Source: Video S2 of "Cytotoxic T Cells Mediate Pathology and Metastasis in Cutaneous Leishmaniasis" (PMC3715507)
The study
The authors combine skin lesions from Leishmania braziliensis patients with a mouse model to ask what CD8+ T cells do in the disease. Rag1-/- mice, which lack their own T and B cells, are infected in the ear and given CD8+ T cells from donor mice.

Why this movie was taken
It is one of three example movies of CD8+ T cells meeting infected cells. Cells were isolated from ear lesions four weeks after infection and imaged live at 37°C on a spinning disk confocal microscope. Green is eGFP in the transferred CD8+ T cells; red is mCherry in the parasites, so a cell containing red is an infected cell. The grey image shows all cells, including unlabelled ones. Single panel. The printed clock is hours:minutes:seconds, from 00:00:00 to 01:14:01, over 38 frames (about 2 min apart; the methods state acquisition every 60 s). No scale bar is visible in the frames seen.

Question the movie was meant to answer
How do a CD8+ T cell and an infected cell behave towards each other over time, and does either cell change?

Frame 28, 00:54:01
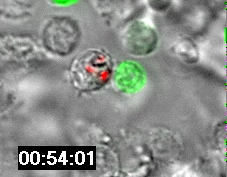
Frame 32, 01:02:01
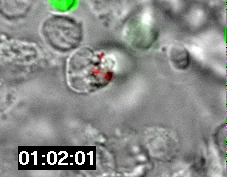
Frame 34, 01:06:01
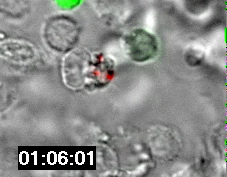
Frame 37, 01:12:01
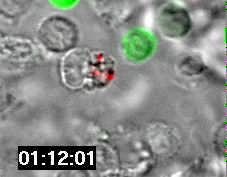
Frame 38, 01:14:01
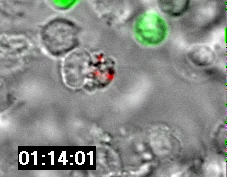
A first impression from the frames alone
Abrupt polar collapse after nearly an hour of contact. Seen: the host looks steady at 60 min. By 62 min it has a smooth pale lobe opposite the T cell and a compact dark part holding granules and parasites. The shape lasts to 74 min and ruffling stops. Established knowledge: perforin-granzyme killing can cause swelling and blebbing. Inference: a late lethal hit, or slowly summed sublethal damage, overcame the cortex in a single step. The side opposite the contact is notable because damage near the synapse might be expected to show there first. Spontaneous death or light damage remains possible.

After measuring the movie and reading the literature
Infected cell bulges after an hour of contact
In one filmed pair, an infected cell swelled into a smooth bulge facing away from a killer T cell after about an hour of contact, as the T cell left; the paper already reports this killing, and the bulge formed on the side that was already clear of parasites before contact.

What cannot be decided comes first. There is no matched infected host without T cells and no death reporter, so cause is untested. In this movie the T cell and the host's granule axis point the same way in all 31 pre-collapse frames, so 'opposite the T cell' and 'on the clear side' cannot be separated.

What is seen is one event. An infected cell sits beside one green CD8+ T cell for about an hour. Between 60 and 62 minutes its outer side becomes a broad, smooth, pale lobe, while parasites and dark granules stay packed on the other side. Correlation of the host's left half with the previous frame drops to 0.29 at frame 32, against 0.74-0.93 in frames 3-31, and reference areas do not jump then. The rim moves from 22.5 to 26 px at once, then to about 30 px over later frames. Onset is abrupt, but 'one step' is too strong.

Two facts were missing from the first reading. The T cell leaves in the same gap: it drops out of focus, a bright dome passes the host, and a green cell is in focus and clear of the host by frame 35. And the host was polarised before contact: at frame 1 granules and parasites already lay on the right.

Evidence from other movies is mixed. In Video S3 (one host) the clear zone exists from frame 1; its angle to the T cell is wide in 5 of 7 measured frames, as a far-side rule would predict, and 60-76 degrees in 2. A neighbour there has a giant clear bleb with no T cell touching it in the frames viewed. In Video S1 (one host) repeated contacts gave no lobe in 45 of 45 frames viewed.

The best explanation is CTL-associated death with a large terminal bleb (about 80%), placed by the host's own layout (about 60%). Both are inferences. A late hit and summed sublethal hits would look the same; summed damage is known in tumour targets (PMC8410835).

The paper already reports this event: conjugates of 10-60 minutes, blebs without visible parasite damage and immediate detachment, citing this movie. Figure 4E prints the same cell, lobe included. Figures 5, 6 and S1 hold no imaging of target shape. What is left is the bleb's side in one cell, with an ordinary explanation at hand. A real test needs many events in which the granule axis is recorded before contact and points away from the contact.

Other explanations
Synapse-directed far-side bleb. For: 1 of 1 event here at about 175 deg; 5 of 7 S3 frames at 133-171 deg (one cell, not independent). Against: the clear side existed before contact; 2 of 7 S3 frames at 60-76 deg. About 15%; the rest of the probability on side (about 25%) is chance or unknown.

Slowly summed sublethal damage. For: about 60 min contact; shown for tumour targets in PMC8410835. Against: no stepwise damage is visible before frame 32, but the film has no damage reporter, so this is weak evidence. A single late hit looks identical. Untestable here; about 25% as the reason for the delay.

Spontaneous or light-induced death. For: the S3 cell with a giant bleb and no T-cell contact in the frames viewed; no matched control film. Against: coincident departure, and the Fig 4F difference. About 15%.

Mechanical effect of the T cell crawling over or pulling away. For: the dome passes the host at frames 32-34. Against: repeated contacts in S1 gave no lobe. About 5%.

Focus, overlap or splice artefact. Against: the lobe outlasts the dome through frame 38 and reference areas do not jump at frame 32. Under 3%.

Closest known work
Nearest: PMC3715507, the source (passages and Figures 4, 5, 6, S1 opened). Same cell; reports contact up to 60 min, blebbing and immediate detachment. Left over: the bleb's side and the host polarity before contact, in one cell.
PMC8410835 (passages opened): contact-to-death lag 1.8 +/- 1.5 h in tumour targets, under 5-25 min in leukocyte-lineage targets; additive sublethal hits. Same: late death after contact. Differs: tumour targets, calcium reporters, many CTLs; no bleb polarity in the passages read.
PMC8323222 (passages opened): NK killing with membrane leakage and large blebs. Same: large terminal blebs. Differs: NK cells, epithelial tumour lines; no far-side rule in the passages read.
PMC5814191 (passages opened): longer CTL contacts when keratinocytes are killed through Fas. Differs: target and route; no bleb geometry found.
PMC5532237 (search listing only): cell geometry predicts bleb site in Dictyostelium.

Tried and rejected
Texture segmentation of the host merged it with debris; areas discarded. A row-profile rim finder locked on interior bright spots; replaced by a polar rim measure. Automatic tracking of the S1 host found a candidate in 143 of 187 frames with area 5th-95th percentile 1684-3320 px; too loose to prove constant size, so S1 rests on viewed frames only. Red area above threshold falls from 209 to 120 px before collapse and then is 76-114; not read as parasite damage, since bleaching or focus could cause it. S3 angles use eye-placed centres, perhaps 15-20 deg error. Searches on bleb side relative to the synapse found nothing on point, which does not prove absence.
Withdrawn from my first draft: 75% for host layout setting the side (now 60%), and 'necessarily opposite', which the collinear geometry does not allow.

